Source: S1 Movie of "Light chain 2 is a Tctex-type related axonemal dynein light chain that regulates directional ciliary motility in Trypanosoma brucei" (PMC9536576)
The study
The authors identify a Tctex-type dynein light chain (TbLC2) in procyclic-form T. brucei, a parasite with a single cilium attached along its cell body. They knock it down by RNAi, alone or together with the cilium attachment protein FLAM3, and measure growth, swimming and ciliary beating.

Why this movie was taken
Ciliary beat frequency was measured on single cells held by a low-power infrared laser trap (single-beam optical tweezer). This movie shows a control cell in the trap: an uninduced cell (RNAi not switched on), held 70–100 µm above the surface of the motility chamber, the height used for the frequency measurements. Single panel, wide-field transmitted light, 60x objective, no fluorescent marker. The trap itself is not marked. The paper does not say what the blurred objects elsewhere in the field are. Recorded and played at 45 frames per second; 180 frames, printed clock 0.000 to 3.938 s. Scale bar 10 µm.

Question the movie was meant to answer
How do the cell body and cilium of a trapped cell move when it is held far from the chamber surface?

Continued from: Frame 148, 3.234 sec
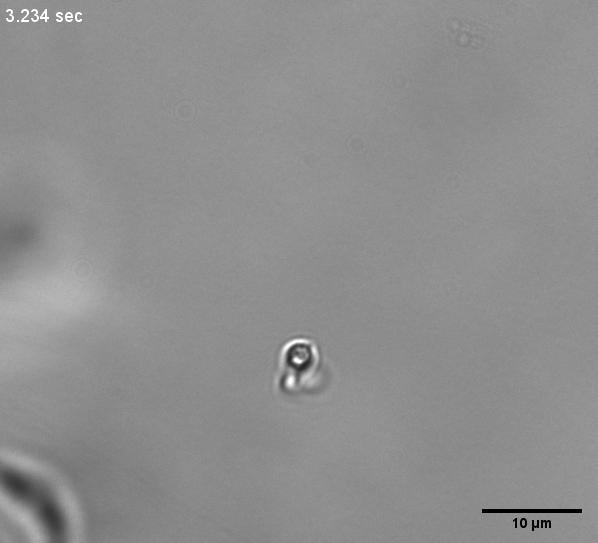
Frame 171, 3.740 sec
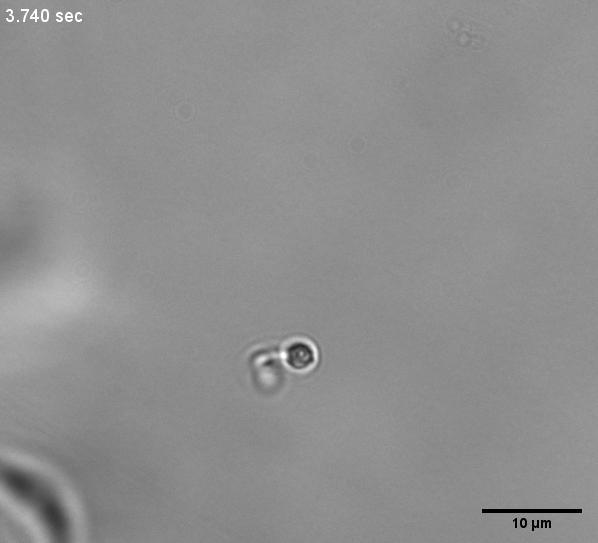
The trapped cell completes three beats in 0.506 s while its whole beat pattern keeps turning backward. A round body with a hooked projection recurs at 3.234, 3.410, 3.564 and 3.740 s. Between these hooks, a bright bend lies on an elongated body, on the side reached by the usual swing, with a blurred end extending beyond it. This is the expected alternation if each dynein-driven wave loads the body through the attached cilium and then releases it. The mean interval of about 0.17 s again gives roughly 6 Hz.

The hooks and the extended ends both step back about 20° per beat, more than 60° in all, which is about half the rate before 3.234 s. A small point on the rim of the body, on the side away from the projection, moves around with them. The body therefore turns along with the cilium, as whole-cell counter-rotation predicts and a change in wave shape alone does not.

The hook's distance from the body's centre grows from about 3 to 4 µm, so the cell is probably tilting back toward the focal plane. Its clearer folded end supports one bend, rather than two, at 3.234 s. The body stays held; the neighbour barely changes.

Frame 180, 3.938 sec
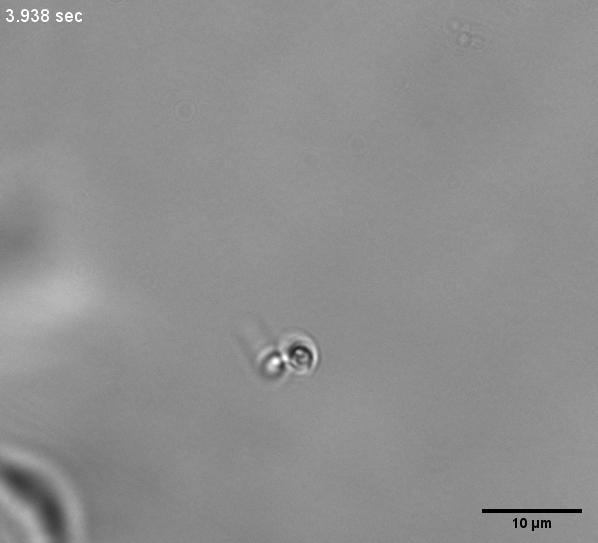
The trapped cell completes one more beat and repeats the opening stage of the next, so its rhythm persists to the end. The hooked bend moves from about 4 to 1.5 µm from the body's centre by 3.828 s, swinging the usual way as the round body becomes uneven and the end beyond it unfolds to about 6–7 µm. That end is already curling as the old bend reaches the body, then forms a hook on a round body by 3.872 s. This overlap again favours dynein-driven bends propagating along the axoneme, tip to base if the projection is anterior.

The bend at 3.938 s resembles the one at 3.784 s, 0.154 s earlier, consistent with about 6 Hz, but lies roughly 30° farther back. With all its backward steps since the start added up, the cell has now rolled through about two full turns, or roughly 30° per beat.

Far from the surface, this uninduced cell thus beats steadily and three-dimensionally through about two dozen beats. It deforms its body with each one and rolls continuously against the wave, while the trap prevents net swimming. In another study, trapped bloodstream-form trypanosomes that rotated in this way proved to be the persistent swimmers when released (PMC4180810). The neighbour barely changes.

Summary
The *T. brucei* cell drives its attached cilium with axonemal dyneins. Their sliding of doublet microtubules becomes bends, and attachment transmits bending force to the body. In this uninduced cell, beating continued from the start to 3.938 s, about two dozen beats, while the trap kept the body within about a micrometre of one place. A cycle repeated: the projecting end hooked, the bend moved inward and swung around the body, the body lost its round profile, and a new hook formed as the old bend merged (0.968–0.990 s). Cycles took about 0.16 s, or roughly 6 Hz.

The cell was seen nearly end-on, and its whole beat pattern turned against the swing throughout, about 30° per beat on average. It completed one full turn in about 1.8 s and about two by the end. The projection reached about 6–7 µm at 0.4–1.2 s, shortened at about 1.3–1.9 s, lengthened again at 2.2–2.5 s, shortened until about 3.2 s and lengthened once more by 3.5 s, probably because the cell tilted as it turned. The neighbouring object, probably another trypanosome, changed shape more irregularly.

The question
The cell does not swim away; it beats in three dimensions and rolls. With each beat the body alternates between round and curled or elongated. The projecting end, probably the anterior end with its cilium, makes repeated bends that move toward the body. Meanwhile body and cilium turn together about the viewing axis at roughly 200° per second, in the direction opposite to each bend's swing. The best evidence is 0.528–0.638 s (one bend travelling inward), 0.968–0.990 s (two bends overlapping), and 0.066 and 1.804 s (projection and body back in the same orientation after one turn).

The cilium cannot be separated from the body, and neither pole is marked, so tip-to-base direction remains an inference. It gains support from work on bloodstream-form cells, which traps held mainly near the flagellar pocket at the posterior end (PMC4180810). In the study's near-surface recording, an uninduced cell lies flat, its thick end bending less than its thin, beating end. One cell at each height cannot show what the height changes.

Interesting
First, the roll is continuous but uneven: it is fastest when the projection looks shortest. The cell may be counter-rotating to balance torque from a chiral wave, with the apparent speed changes partly a viewing effect of tilt. I am fairly confident of the roll, because a point on the body's rim turns with the cilium, and less so of its cause. Trapped bloodstream-form trypanosomes also rotate, at about 1 Hz with some 15 beats per turn (PMC4180810); here it is about 0.55 Hz and 11–12 beats. Three-dimensional imaging with a marker on one side of the body would separate rolling from tilting.

Second, a new hook begins before the old bend merges, and the body rounds up just afterward. The cilium may start each wave without waiting for the last to finish, while the body springs back elastically. The overlap is fairly certain, the recoil less so. Three-dimensional imaging with axoneme and tip markers would test both.

Third, roughly 6 Hz is well below the 15–20 Hz reported for the tip-to-base beat of *T. brucei*, and not far above the 3–5 Hz of the reversed beat in procyclic cells (PMC6737910). The near-surface cell repeats faster, at about 11 Hz. Temperature, trapping or cell condition may slow this cell, or it may simply vary; if the held end were anterior, the beat would be a reversed one. The cycle is well supported, its cause unknown. Marking one pole, recording at several hundred frames per second and varying laser power would decide.

